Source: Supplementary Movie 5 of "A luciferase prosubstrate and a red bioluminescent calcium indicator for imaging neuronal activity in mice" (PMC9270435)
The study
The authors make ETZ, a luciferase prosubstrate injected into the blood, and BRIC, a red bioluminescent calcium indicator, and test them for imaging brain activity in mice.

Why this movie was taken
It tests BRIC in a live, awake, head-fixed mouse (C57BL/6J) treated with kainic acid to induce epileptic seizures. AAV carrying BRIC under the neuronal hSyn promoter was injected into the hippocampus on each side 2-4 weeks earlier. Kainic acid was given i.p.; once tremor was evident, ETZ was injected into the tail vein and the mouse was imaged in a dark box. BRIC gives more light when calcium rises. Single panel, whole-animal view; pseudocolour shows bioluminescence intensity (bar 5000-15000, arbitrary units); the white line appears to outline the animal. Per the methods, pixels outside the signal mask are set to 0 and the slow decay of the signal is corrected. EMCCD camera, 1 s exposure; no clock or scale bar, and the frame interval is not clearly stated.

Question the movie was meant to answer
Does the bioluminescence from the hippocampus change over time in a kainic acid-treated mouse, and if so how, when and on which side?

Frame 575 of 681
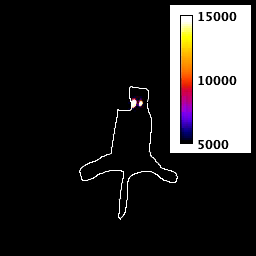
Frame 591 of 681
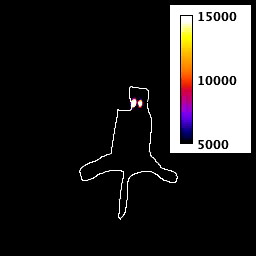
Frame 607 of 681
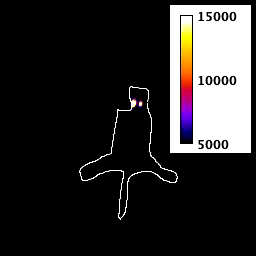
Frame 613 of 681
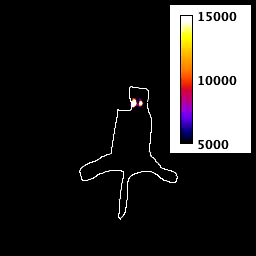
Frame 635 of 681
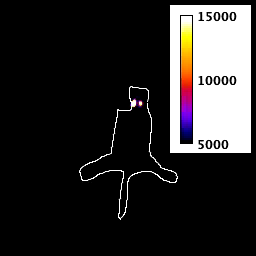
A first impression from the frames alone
Deep dip and recovery shared by both hippocampi within about 10 frames. Frames: after 603 both sides fall together, with a low near 609 (right about half its recent light above the display floor, left margin below its starting brightness). Both then recover broad cores by about 617. The change is much larger than flicker and no side visibly leads. Inference: it could be a joint pause in synchronous bursting followed by re-ignition, which would require a fast shared brake and restart. It could also be a brief loss of blood flow or oxygen (for example a breathing pause during a seizure, since the luciferase needs oxygen) or a head shift, because the foci move very slightly rearward. The dip is therefore either a network event or an unintended readout of respiration.

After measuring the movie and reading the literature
Seizure glow briefly drops on both sides together
Once, in one seizing mouse, the calcium-dependent glow from both hippocampi dropped together by roughly a quarter to two fifths within about 4-6 seconds and partly came back about 8 seconds later, and the film cannot tell a real pause in seizure activity from a loss of light by head movement, blood or oxygen.

What would settle the cause cannot be run here: EEG on both sides, head video, oxygen or breathing, and a calcium-insensitive reporter in the same seizure. What follows is one event in one mouse.

The two hippocampi carry a calcium-dependent light source. After about 50 frames of rising light, 2 of 2 foci fall together just after frame 603, are lowest at 607-611 and are bright again by 617. Above the display floor the right drops to 51%. The floor exaggerates this: censored fits give losses of 23% left and 29% right, unclipped pixels 27% and 35%, and the paper's whole-brain trace about 42% (my reading). It is the largest joint step down in the film, about six times the usual scatter and twice the next. No side leads by more than the two-frame sampling. Two other abrupt notches, near 97 and 189, are uneven between sides.

The paper plots the event. The sixth BRIC trace of Fig. 4c matches this movie and has the notch near 608 s, which also gives about 1 s per frame. The passages I read do not mention it, and the trace pools both sides. Only the two-sided timing is added here.

I favour, at about 0.5, a pause or end of seizure calcium followed by a second rise. The left returns to about its own baseline; 0 of 6 calcium-insensitive kainate traces has a comparable trough (by eye); the sensor falls within seconds after footshock. Kainate hippocampus is known to run from build-up to a large calcium wave, and in rats spreading depolarizations follow seizure end by 9-16 s, nearly together at distant sites.

Against it: the second rise here is the smaller one, unlike those reports. The right stays 29% above baseline. The fractional loss is almost equal on both sides although the right had risen more, as a shared optical or oxygen loss would give. The foci move back about 0.27 px just then, the largest such excursion in the film. With width left free, the left peak barely falls and the loss shows as narrowing, because clipping confuses height and width.

Displacement elsewhere barely predicts brightness, so a shift alone is a poor cause, but a convulsive tilt or shading is not excluded, nor is a short change in blood or oxygen; the controls' seizure severity is unknown. The dip is seen; its cause is open.

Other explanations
1. Head jerk, tilt or shading in a convulsion, about 0.25. For: the largest 3-sample rearward excursion of the movie (0.27 px) is at the dip; I found no motion correction in the methods passages read. Against: elsewhere displacement hardly predicts brightness (r 0.14 left, 0.04 right; slope +0.06 and +0.02 log units per px, the wrong sign; sideways r -0.30 left, -0.04 right); spots narrow, not blur. Tilt and shading are untested.
2. Brief loss of blood flow or oxygen, or more absorption by blood, about 0.18. For: near-equal fractional loss; luciferase needs oxygen (stated in PMC12351538). Against: 0 of 6 BREP kainate traces show a comparable trough (by eye), though seizure severity in those mice is unknown; the 4-6 s fall and 8 s return look quick (inference); a common scale factor would not narrow the spots, though clipping makes the width uncertain. Postictal low oxygen lasting over an hour (PMC5154758, abstract only) is far slower. 
3. Noise, encoding, repeated frames, clipping or decay correction, about 0.07. Against: z about -6, both foci, no duplicates; the paper's plotted trace has it; a monoexponential correction cannot make a 10 s notch.

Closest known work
Nearest: PMC6418290 (opened). Fibre photometry in kainate mice; 'wave 2' is a calcium build-up then a spreading-depression-like wave at or after seizure end, about 125 s in all; in CA3 it falls below baseline. Same: drug, region, two phases. Differs: no left-right comparison, second phase larger, no trough between phases stated. 
PMC4770289 (opened): kainate, CA1 imaging with EEG; flashes and build-up, then a wave (half width 31 s). No left-right comparison in the passages read; wave large. 
PMC13607438 (opened): PTZ rats; hippocampal spreading depolarization 9-16 s (mean) after seizure end, near-simultaneous at distant sites; electrical, not calcium; concludes it does not end hippocampal seizures. 
PMC10809036 (opened): PTZ, cortex; a terminal spreading calcium wave after the ictal event. 
PMC9087744 (opened) and PMC12351538 (opened): no such trough in the passages read. 
PMC5154758, PMC7566700: abstracts only; slow postictal low oxygen and vasoconstriction. 
Left as new: only that the two sides fall and recover together within 2 frames, once, in one mouse.

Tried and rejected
Display-floor sums as a measure of depth (overstate it). Template scaling (failed on the clipped left focus). Free-width fits for amplitude (amplitude and width trade off). Head shift alone as the cause (brightness hardly follows displacement). Repeated frames (none). Even-numbered frames (not available). Searches on oxygen, apnoea and bilateral postictal calcium: no report of this trough seen in the results.

